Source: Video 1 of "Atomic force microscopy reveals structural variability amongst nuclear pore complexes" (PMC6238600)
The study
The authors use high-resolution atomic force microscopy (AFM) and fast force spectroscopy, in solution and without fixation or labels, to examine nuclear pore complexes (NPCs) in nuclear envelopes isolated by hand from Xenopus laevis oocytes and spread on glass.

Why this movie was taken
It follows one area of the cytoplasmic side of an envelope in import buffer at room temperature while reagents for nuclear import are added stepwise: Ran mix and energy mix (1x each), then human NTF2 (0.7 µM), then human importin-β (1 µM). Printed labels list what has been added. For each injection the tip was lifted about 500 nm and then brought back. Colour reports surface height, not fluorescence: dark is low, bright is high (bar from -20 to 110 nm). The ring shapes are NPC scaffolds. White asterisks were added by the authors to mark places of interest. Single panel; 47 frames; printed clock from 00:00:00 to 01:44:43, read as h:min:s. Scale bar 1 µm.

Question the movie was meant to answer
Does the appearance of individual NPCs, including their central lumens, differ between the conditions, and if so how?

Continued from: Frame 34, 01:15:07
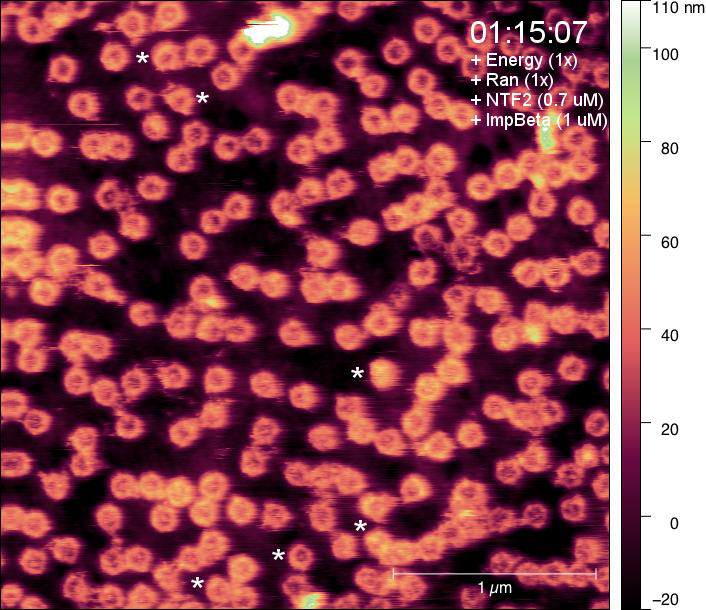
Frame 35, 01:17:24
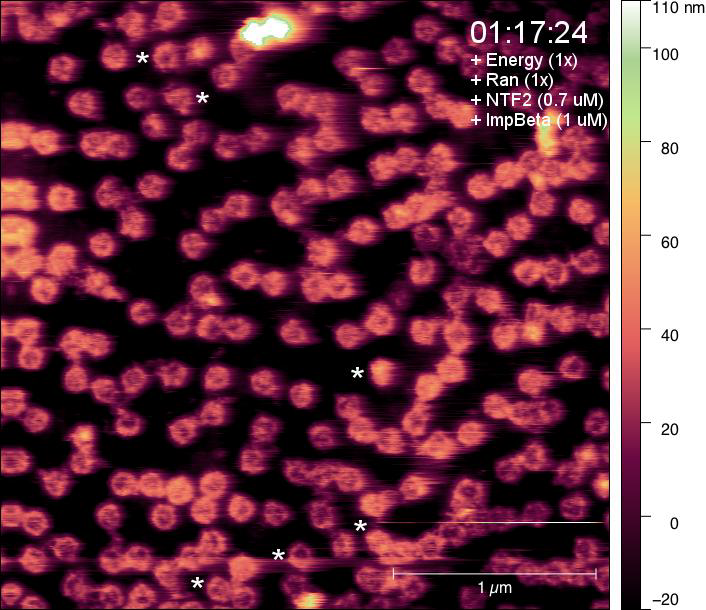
The pore complexes keep the shallow lumens that appeared after importin-β was added and fill further, the median lumen now only about 2 nm below its rim. This fits receptor held in the FG meshwork by many weak contacts, where individual molecules could exchange while the layer as a whole persists. The top of the membrane, least filled in the last scan, is now as full as the rest, so its lag was probably a matter of when it was scanned. The mid-field asterisked pore stays capped. Only a few scattered pores keep noisy lumens 8–10 nm deep or more, which could mean slower filling or fewer accessible FG sites.

The evidence is still not clean. Rims and membrane both read lower, so the baseline has dropped, and many rings trail sideways or blur, which would also hide lumens. The low, faint pore is now barely resolved, probably for the same reason. The scaffolds keep their positions and spacing, so any importin-β effect lies within individual pores rather than in their arrangement. Sharper scans are needed to separate filling from poor tracking or an importin-coated tip.

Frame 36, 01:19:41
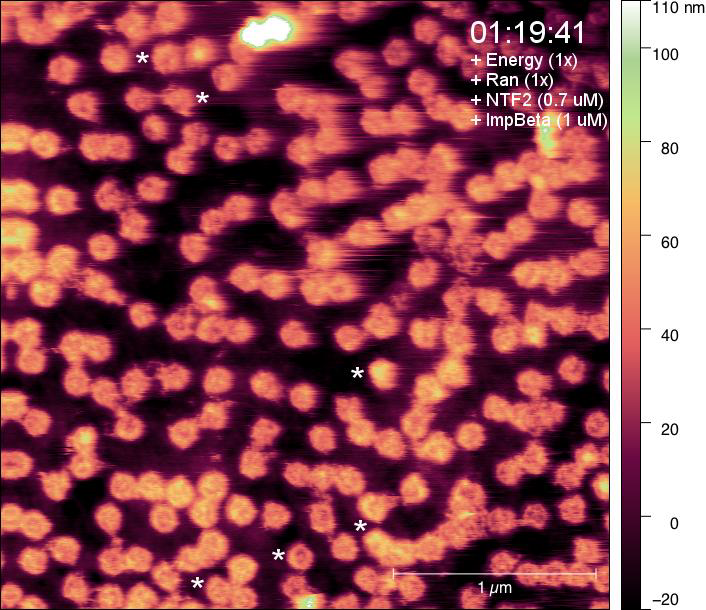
The pore complexes now look filled across nearly the whole envelope, three scans after importin-β was first listed, strengthening the case for receptor accumulating in the FG meshwork. Centres on average now stand about level with their rims, and they have climbed slightly more than the rims, so the general rise in height cannot account for all of it. From the first slight shallowing, filling took only about three scans. A few scattered pores have kept lumens about 10 nm deep or more over consecutive scans, so pores probably differ in FG content, accessibility or damage.

The lower membrane gives cleaner evidence than the last scan. Its pores have rounder, better-separated outlines yet stay flat-topped, while one beside a lower asterisk still shows a small lumen. The tip can therefore still detect an opening there, which weakens poor tracking as the sole cause. Rims remain broad and many upper pores trail sideways, so an importin-coated tip may still exaggerate the filling. The scaffolds keep their spacing, and the low, faint pore is visible again, so its near-disappearance was a height-baseline effect. The mid-field asterisked pore now rises above its own rim.

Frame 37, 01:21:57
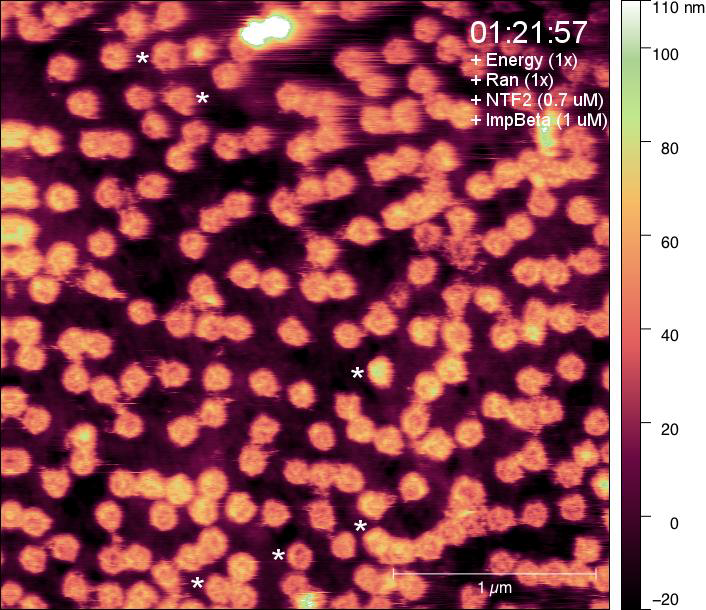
The pore complexes stay filled as the image sharpens, the test earlier notes were waiting for. In the middle membrane, pores that trailed sideways one scan ago now have round, separate outlines, yet most lumens remain flat or show only a slight central dimple; only the uppermost pores still smear. Poor tip tracking alone would have let the deep holes seen under NTF2 return, so importin-β held in the FG meshwork is now the better explanation. The slight dimples suggest material filling close to rim height rather than sealing the pore over. A tip broadened by adsorbed importin remains possible, since the rims are still slightly wide.

Filling is not uniform: the pore beside a lower asterisk keeps a small lumen, and the low, faint pore stays low and grainy, perhaps because it offers less accessible FG protein. The mid-field asterisked pore, open until material appeared in it under NTF2, now has a centre about 8–9 nm above its own rim and higher than last scan. Receptor binding to that material, or to FG protein displaced with it, could explain the extra height. The scaffolds keep their spacing.

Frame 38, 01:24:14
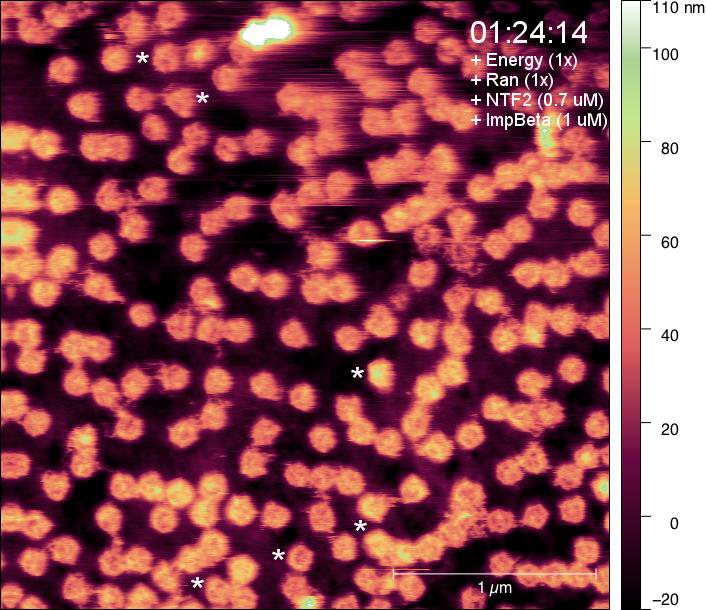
The pore complexes hold their filled state: about eleven minutes after importin-β was first listed, their lumens neither reopen nor visibly rise further in this scan. Most of the filling appeared within the first few scans, so the FG meshwork has probably come close to a balance in which receptors bind and leave at similar rates. Ran and nucleotide are still present yet do not empty the lumens. In cells a stable pool of importin-β also sits at the pore, only part of it quickly turned over by RanGTP (PMC4375889), so retention need not mean that Ran is inactive; too little RanGTP forming here is the other possibility.

In the better-tracked middle and lower membrane, pores stay round and well separated with flat tops or faint dimples, again favouring filling over poor tracking. An importin-coated tip is still not excluded. The pore beside a lower asterisk keeps a small lumen within scan-to-scan flicker. The mid-field asterisked pore keeps its higher centre, and the scaffolds keep their spacing. Strands between neighbours merely reshape, so the lasting change remains in the lumens.

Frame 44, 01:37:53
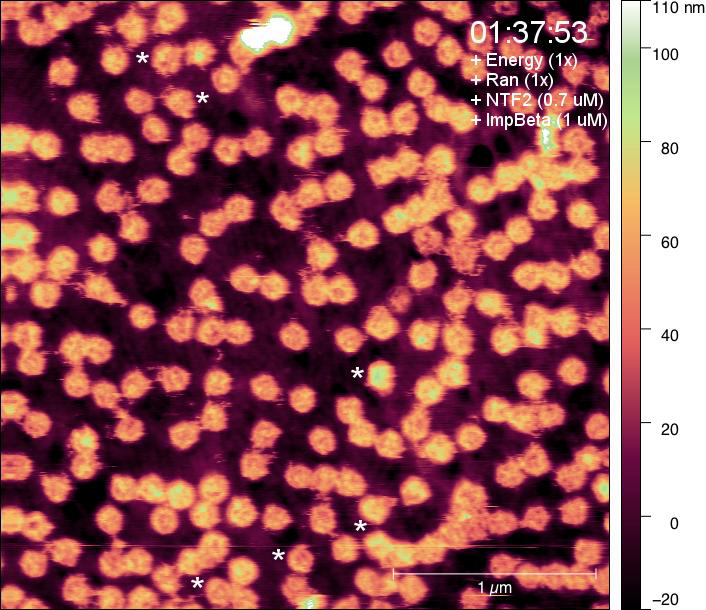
The pore complexes keep their filled lumens about 25 minutes after importin-β was listed, so its effect lasts rather than reversing as the apparent shallowing under NTF2 did. Pores smeared in the upper membrane become separate, round scaffolds over the first few scans, yet their centres stay level with or slightly above their rims, with only shallow, grainy dimples. Better tracking therefore exposes filled pores rather than restoring the deep holes, the strongest support so far for importin-β held by many weak contacts in the FG meshwork. Isolated pores have the same outer diameter as before importin-β, about 140 nm at half height, and fine strands and membrane pits are resolved, so a tip broadened by adsorbed importin is now an unlikely main cause.

Over the first three scans centres and rims rise together a few nanometres more above the membrane, even where tracking was already good, then level off. Slow further uptake, including on the cytoplasmic rim, would do this, as would firmer material under the tip. The mid-field asterisked pore gains more: its centre climbs to nearly 90 nm, about 10 nm above its own rim, perhaps receptor added to the material lodged there under NTF2. The low, faint pore stays low and grainy. No scaffold clearly moves or dilates.

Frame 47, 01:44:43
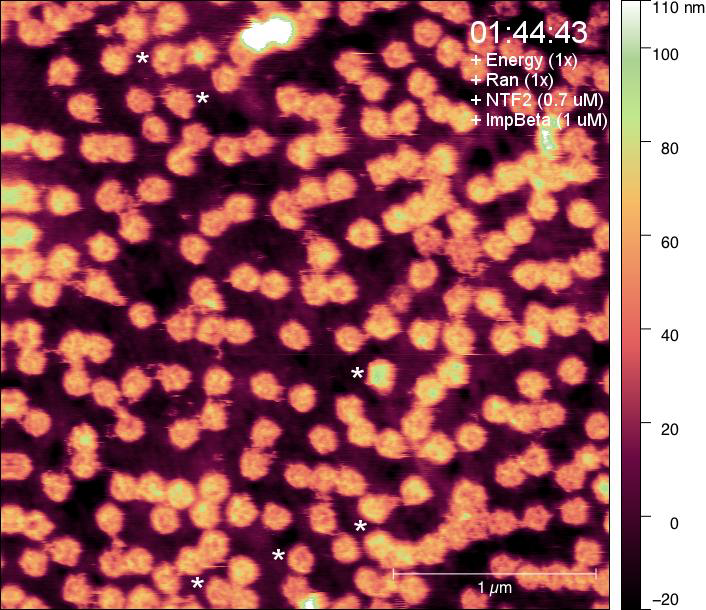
The pore complexes end the movie still filled, about half an hour after importin-β was listed, with no further shared change in lumen or scaffold. Their centres stay about level with the rims, on average 2 nm above them, and the faint dimples flicker without any pore clearly reopening. This fits receptor exchanging in the FG meshwork while the total bound stays steady, although exchange itself is too fast to see here. The mid-field asterisked pore keeps the tallest centre among its neighbours, near 90 nm against about 57 nm for a typical pore, and the low, faint pore stays low.

The membrane pits near the upper right pores blur in the last scans, so the tip is resolving slightly less, but this small change cannot account for lumens that have stayed filled through sharper scans.

Across the movie, Ran and NTF2 left lumens about 23–24 nm deep, whereas importin-β was followed within about three scans by lasting filling of most pores without moving or dilating their scaffolds. The few single-pore changes before it came with tip disturbances and involved only individual pores. Because reagents were added cumulatively and never washed out, the movie cannot show whether the filling reverses or needs the earlier additions.

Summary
Nuclear pore complexes are eightfold scaffolds whose lumens hold flexible FG nucleoporins. Transport receptors cross by binding FG repeats, RanGTP releases importin-β from cargo, and NTF2 recycles RanGDP. At baseline (00:00:00), most pores stood as rings about 50 nm above the membrane with lumens about 24 nm below their rims, and a few held raised material. Ran and energy mix (listed from 00:02:16) and NTF2 (from 00:29:35) produced no lasting shared change; lumens stayed 22–24 nm deep. Single pores did change lastingly beside tip disturbances: asterisked pores in the lower membrane lost a clear lumen (00:11:23) or part of their outline (00:25:02), and the mid-field asterisked pore, open until then, acquired a raised centre (00:38:42). After importin-β was listed (01:12:51), the median lumen depth fell to about 19 nm in that scan, 9 nm at 01:15:07, 2 nm at 01:17:24 and none by 01:19:41. Centres then stayed level with or slightly above their rims until 01:44:43, while the scaffolds kept their arrangement and outer diameter. The likeliest explanation is importin-β accumulating in the FG meshwork through many weak contacts, with binding and release eventually near balance. The receptor itself is unlabelled, so its identity there is inferred.

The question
Yes: individual pores differ between conditions, mainly in their lumens. Most remain recessed at baseline, in Ran and energy mix (00:25:02) and with NTF2 (00:47:48), but become filled after importin-β (01:44:43). The scan at 01:17:24 shows the change but is blurred; sharper scans from 01:21:57 to 01:37:53 make poor tracking an inadequate explanation. Isolated pores also return to their earlier outer diameter, about 140 nm at half height, while staying filled, so an importin-coated tip is an unlikely main cause. The movie answers clearly that appearance changes, but only partly why. Additions were cumulative, without washout or an importin-β-only control, and height cannot separate added receptor from stiffened FG protein. A Ran or NTF2 effect without a height change remains possible; in other work NTF2 below about 1 µM barely changes FG-layer height (PMC4336380).

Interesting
First, filling is caught in progress. At 01:15:07 upper pores are still about 14 nm deep and lower ones about 6 nm. Drift suggests that successive scans ran in opposite directions, which turns this pattern into one continuous decline over roughly two to three scans, moderate confidence. Since receptors bind FG films about as fast as they arrive in other work (PMC4874776), mixing may set the pace. Scanning a few pores fast after a rapid buffer exchange would test this.

Second, the mid-field asterisked pore switched from open to occupied within one scan at a tip disturbance under NTF2, then rose to nearly 90 nm after importin-β, above its own rim. The switch is clear; the cause is not. Lodged cargo, a loose strand or displaced FG protein that later bound receptor could explain it, as could a deformed scaffold. Deliberately nudging single pores, with force curves before and after importin-β, would test these.

Third, the low, faint pore near mid-field stays low and grainy in every condition, suggesting a damaged or incomplete scaffold with fewer accessible FG repeats. The persistence is fairly certain, the cause is not. Imaging many such pores, then labelling cytoplasmic-ring and FG nucleoporins, could distinguish missing parts from a deeper position. Strands that flicker around fixed attachment sites beside some pores suggest anchored filaments; antibody labelling could identify them.

